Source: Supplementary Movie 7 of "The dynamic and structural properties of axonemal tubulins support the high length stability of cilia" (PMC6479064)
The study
The authors extract tubulin with salt from axonemes of the green alga Chlamydomonas reinhardtii, purify it by chromatography, and film the microtubules it forms in vitro, to ask how axonemal tubulin behaves.

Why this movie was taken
It is one of two label-free movies described as fast imaging, made to follow microtubule ends more closely than the usual one frame per 5 s. Purified tubulin with GTP, at 28 °C, is assembled from GMPCPP-stabilized bovine brain seeds fixed to the coverslip by antibodies. Imaging is interference reflection microscopy: there is no fluorescent marker, a microtubule appears as a dark line on a grey background, and seed and extension are not distinguished by colour. Single panel. The clock runs from 00:00 to 07:05, apparently min:s, over 251 frames (about 1.7 s apart if even; the methods give 10 frames per second for fast imaging, so the spacing is unsure). The scale bar length, tubulin concentration and end polarity are not stated. The round object near the microtubule is not identified.

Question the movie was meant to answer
How do the length, shape and contrast of the microtubule and its ends change over time?

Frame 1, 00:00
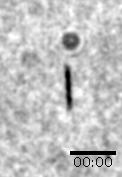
The system is a single microtubule being built from axonemal αβ-tubulin on a GMPCPP-stabilized bovine brain seed. Antibodies hold the seed to the coverslip, and its slowly hydrolysed nucleotide keeps its lattice from depolymerizing, so both of its ends can serve as templates. GTP-tubulin from solution adds to those ends, and hydrolysis follows inside the new lattice. In work on other tubulins, a GTP-rich cap protects the growing end; losing it triggers catastrophe, when protofilaments peel outward and the polymer shortens rapidly, and the plus end usually grows faster than the minus end. The experiment asks how *Chlamydomonas* ciliary tubulin, which normally forms very stable doublets, behaves without its axonemal partners, and samples finely enough to follow the ends.

At 00:00 the polymer is a straight, strongly contrasting rod, nearly as long as the scale bar and held flat near the glass, where interference makes it dark. How much of it is seed cannot be told: one or both ends may already carry ciliary-tubulin lattice, which would look the same. Both tips fade over a short distance, which could be optical blur, uneven protofilament ends or newer lattice; one frame cannot separate these. Nor can it tell growth from pause, or plus end from minus. The round body beyond one tip is unidentified and does not visibly touch the polymer.

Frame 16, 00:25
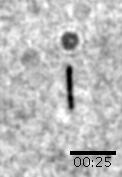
Neither end has gained or lost a resolvable length of lattice in 25 s, so the polymer is in net pause at this resolution. It stays straight and close to the glass, as expected of an antibody-held rod. The stillness does not show that the rod is all seed. Bare GMPCPP ends could be waiting to start an extension, or extensions already present could be gaining and losing subunits at nearly equal rates, still protected by their GTP caps.

The end away from the round body faded gradually at first and now looks darker and blunter. Lagging protofilaments there may have filled in, but a tip settling nearer the glass or a slight focus change would look the same. A faint, recurring weak spot behind this end might mark a seed–extension junction or a lattice irregularity; contrast alone cannot tell which.

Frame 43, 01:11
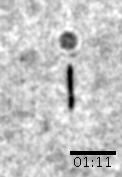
The microtubule is still close to a pause after 71 s: neither end has moved by more than the blur of its own tip, and the whole rod has gained at most a few hundredths of a scale bar. In the study's companion movie of brain tubulin, extensions lengthen by about 0.07 of the same-sized bar per minute (about 0.2 µm per minute by that movie's labelled bar), so a single end growing steadily at that rate would be just detectable by now. Very slow addition, delayed outgrowth from a seed end, or a balance of subunit gain and loss on existing extensions all fit.

The blunt tip noted at 00:25 did not last; that end fades gradually again, so lasting filling-in of protofilaments there now looks unlikely. The weak spot stays at the same place on the polymer, and from about 00:47 the short segment beyond it looks broader. A fixed feature such as a lattice defect or a junction is plausible, with the segment perhaps wobbling between anchors or a short piece lying alongside it. The faint arc between the round body and the near tip is probably that body's interference fringe, not new lattice.

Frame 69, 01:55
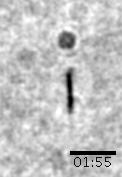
The end nearer the round body has begun to shorten fast, probably a catastrophe, while the opposite end grows slowly. The near end holds until about 01:43; its dark shaft then draws back by about an eighth of the scale bar in roughly 12 s, more than half a bar per minute. A GMPCPP seed should not shorten like this, so this end probably carried ciliary-tubulin lattice that had lost its protective cap. The loss looks partial: by 01:55 a pale tip, leaning to one side, remains beyond the retreating dark shaft, as if some protofilaments persist while most disassemble. It fits the authors' caption, which describes stable curved protofilaments after a catastrophe. Bending or lifting from the glass would also weaken contrast and may contribute.

The end away from the round body creeps outward by about a twentieth of the scale bar, as a faint, tapered tip beyond a dark shaft that does not advance. This fits slow tubulin addition on a few leading protofilaments. The weak spot stays put, and the near end retreats about twice as far as the far one advances, so lengthwise sliding of the rod does not explain the change.

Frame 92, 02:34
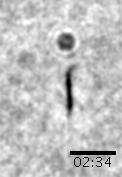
The shortening at the end nearer the round body stops and partly reverses, leaving a pale, curved tip structure. The dark shaft retreats until about 02:07, having lost roughly a fifth of the scale bar since 01:43, and uncovers a hook whose tip hardly moves. Between 02:07 and 02:34 the shaft regains about half of that loss, at nearly 0.3 bar per minute, several times faster than the opposite end grows. This resembles a rescue in which tubulin refills the wall along protofilaments that survived the catastrophe. Settling of a lifted segment could add to the darkening.

The hook flickers in contrast but always bends the same way, and at 02:34 its tip starts to reach farther out. In the study's brain-tubulin movie, extensions shorten back within about ten seconds and leave straight ends without hooks, so persistent curved remnants may be a property of this tubulin. The hook is probably an incomplete sheet or bundle of axonemal protofilaments; a whole tube bent aside and partly lifted remains possible, since the hook spans much of the length that the shaft lost.

The opposite end stays tapered and advances by only about a fiftieth of the scale bar.

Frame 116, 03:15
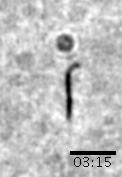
The curved end lengthens and then becomes a stable extension, while the opposite end fills in its taper. The hook nearer the round body reaches out quickly between 02:34 and about 02:44 and slowly afterwards, gaining about 0.14 of the scale bar along its curve by 03:15 with the same direction of bend. The shaft below it barely advances, so tubulin was probably added to the surviving curved protofilaments without closing the wall, although a lifted tip coming down into view could supply part of the quick step. In other work, GDP-protofilament curls are too tight (tens of nanometres) to resolve here, which argues for a broader sheet or bundle, or a bent tube.

The hook's tip is often darker than its bend, so the tip has probably settled near or stuck to the glass while the bend is arched or contains fewer protofilaments. Such a contact could also hold a closed tube to one side.

At the opposite end the faint tip advances by about 0.07 of the scale bar, but the dark wall advances by about 0.12, mostly between 02:50 and 03:10. Lagging protofilaments there are probably catching up with the leading ones, shortening the taper. The weak spot stays put, so the rod has not slid.

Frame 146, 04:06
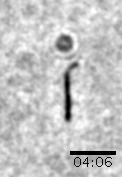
The two ends are still in different states: the curved one is in net pause, while the opposite one extends slowly and becomes compact.

The hook nearer the round body neither lengthens nor shortens beyond its flicker through 04:06, so subunit gain and loss there are probably nearly balanced, or exchange is very slow. Its shape still shifts, from a smooth arc to a straighter segment leaving the shaft at a sharper, paler bend from about 03:49. Its tip is not darker than the bend around 03:32, then darkens again, so firm sticking to the glass, as I suggested at 03:15, looks less likely than a flexible structure changing height. Fewer protofilaments at the bend would also make it pale and easy to flex.

The opposite end advances by only about 0.04 of the scale bar, while its dark wall gains nearly twice that. The filling-in seen before 03:15 therefore continues, and the tip is dark and blunt from about 03:49. Lagging protofilaments catching up explain both changes, although settling toward the glass could add to the darkening. Neither end shows a new shortening.

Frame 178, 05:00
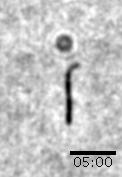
The microtubule is still growing slowly at the end away from the round body, which advances by a little over a twentieth of the scale bar, while the weak spot and the round body hardly move along its axis. Most of this gain comes by about 04:42. The tip stays dark and blunt as it advances, so axonemal tubulin is probably being added across its protofilaments fairly evenly. Settling toward the glass could darken the tip but would not explain the added length.

The curved end remains in net pause. Its tip shifts by less than the growing end and mostly sideways, so lengthwise sliding explains little of that gain. Its contrast keeps fluctuating: the tip is darkest from about 04:35 to 04:50 but evenly faint by 05:00. From about 04:15 a bright spot recurs just beyond it. In the study's companion movie of a growing axonemal microtubule, similar bright segments at the tips continue the line of the filament, so here the last stretch of protofilaments may rise from the glass far enough to invert its contrast. This supports a flexible structure changing height.

The shaft is now slightly offset and often thinner at the weak spot, which supports a persistent defect or junction, perhaps one that bends easily. Whether it marks the seed boundary remains unknown, as does each end's polarity.

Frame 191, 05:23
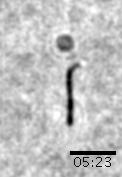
The microtubule's curved end is reorganizing at its base without changing its reach, while the opposite end keeps growing. From about 05:07 the shaft just below the bend becomes darker and thicker, and it stays so through 05:23. The dark lattice therefore runs farther into the bend, and the paler hook leaves it at a sharper corner. Because the hook's tip barely moves, this is not simple elongation. Protofilaments at the hook's base may have zipped into a more complete wall, or tubulin may have filled gaps there. The base settling closer to the glass would also darken it, and contrast alone cannot decide. The hook stays faint, and the bright spot beyond its tip is clear again at 05:12 and 05:23, so the tip probably lifts away from the glass.

The end away from the round body gains about 0.04 of the scale bar in 23 s, at least as fast as in the preceding minute, and stays blunt. Tubulin addition there has not paused. Neither end shows rapid shortening.

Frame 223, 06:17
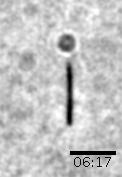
The curved end straightens into the line of the shaft, beginning with a sudden step. Between adjacent frames at about 05:38 and 05:40 the hook swings outward, gaining about a tenth of the scale bar in reach; over the next 20 s or so the remaining bend relaxes to a slight lean, and the formerly pale stretch darkens into shaft-like wall. Contour length does not fall and rises slightly, so the lattice was reshaped or brought down into view, not removed.

A step within two seconds fits release of a glass contact or a snap from bent to straight. The slower darkening fits protofilaments closing side to side or settling toward the glass. With kinesin-5 on other tubulin, curved protofilament bundles straightened within seconds as they joined the wall (PMC4600729), so closure of a sheet is plausible here, but a bent tube set free is not excluded.

In the last few seconds, by 06:17, the tip swings upright and its visible reach drops by about a tenth of the scale bar. The sideways swing favours a change in posture or height, but tubulin loss cannot yet be excluded.

The opposite end is in net pause. The shaft's weak spot is still paler than its surroundings, even as the shaft straightens.

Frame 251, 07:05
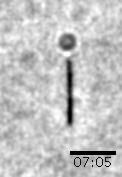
The end nearer the round body recovers its reach and stays nearly straight, so the dip at 06:17 was not the start of a catastrophe. The tip is back within about 3 s, dips again slightly around 06:46 and tapers with a slight lean around 06:49, then is darker and longer by 07:05. Such quick reversals far outpace the slow tubulin addition seen at the opposite end. A bright spot sits just beyond the tip from about 06:19 to the end, only on the side of the round body that faces the polymer; the rest of that body's fringe does not brighten. It probably marks a last stretch of lattice raised from the glass, so the visible dark tip may understate this end's length. The reversals then reflect a flexible tip changing height, although brief loss and re-addition of tubulin is possible. The hook does not return, which fits a sheet that closed into a tube but cannot exclude a bent tube that straightened.

The opposite end remains blunt and in net pause. The paler, slightly offset spot persists mid-shaft, as expected of a lasting defect or junction. Across the movie, growth was slow, and the one rapid shortening, at the end nearer the round body from about 01:43 to 02:07, was arrested and rebuilt.

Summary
A GMPCPP seed held by antibodies offers two ends to which GTP-bound ciliary tubulin can add, and the polymer lengthened overall from about 1.0 to 1.4 scale bars. Both ends were nearly still until about 01:40.

At about 01:43 the end nearer the round body shortened, probably in a catastrophe: its dark shaft lost roughly a fifth of a bar by 02:07 and uncovered a pale, curved tip. About half of the loss was rebuilt by 02:34. The hook lengthened, mostly before 02:55, then kept its reach and bend, with flicker, until about 05:38. Its base darkened from 05:07. It swung outward suddenly by 05:40, relaxed over about 20 s and darkened. Its reach dipped at 06:17 and recovered within about 3 s. The hook was probably a set of protofilaments that survived the catastrophe and later closed into a tube, but a bent, partly lifted tube remains possible.

The end away from the round body grew slowly, gaining about 0.3 bar by 05:23. Its faint taper filled in, mainly between 02:50 and 03:10, and was blunt by 03:49; it then kept growing until 05:23 and paused.

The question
The movie answers this partly. Length is clear: 00:00 and 07:05 show net gain at both ends, more at the end away from the round body, with one arrested shortening at the other (01:43 to 02:07). Shape is clear too: 01:55, 03:15, 05:23 and 07:05 show one end leaning, hooking and straightening, while the other changes from tapered to blunt.

Contrast changed repeatedly, with a pale hook, a darkening base (05:23) and a straight end with a bright spot beyond it (07:05). Its cause is only partly resolved, because protofilament number and height above the glass both affect it. Polarity and seed boundaries cannot be assigned. If the bar is 3 µm, as labelled in the brain-tubulin movie, the shaft retreated at a little under 2 µm per minute.

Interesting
1. Shortening left a curved remnant that lasted more than three minutes, and the shaft regrew beside it faster than the other end grew. The study's brain-tubulin movie shows rapid shortening with no hooks. I am fairly confident of the sequence and of the match to the authors' caption, less so that the remnant is an open sheet. Cryo-electron tomography of ends frozen after catastrophe could count protofilaments.

2. The hook straightened in two steps, a swing within two seconds and then slower darkening. The first could be release from the glass or a snap of the sheet, the second wall closure or settling. I am confident of the timing, not the cause. Imaging that measures height and mass separately would help.

3. The two ends differed: one shortened, hooked and straightened, while the other grew with a taper that filled in. Polarity might explain this, but one polymer gives low confidence. Polarity-marked seeds or gliding on kinesin, with many filaments, would test it.

4. A pale, slightly offset spot recurs mid-shaft at a similar place (01:55, 05:23, 07:05). It could be a seed junction, a protofilament-number change or a lattice defect. I am fairly sure it recurs, but not of its cause. Fluorescent seeds would test the junction idea, and cryo-electron microscopy the lattice.

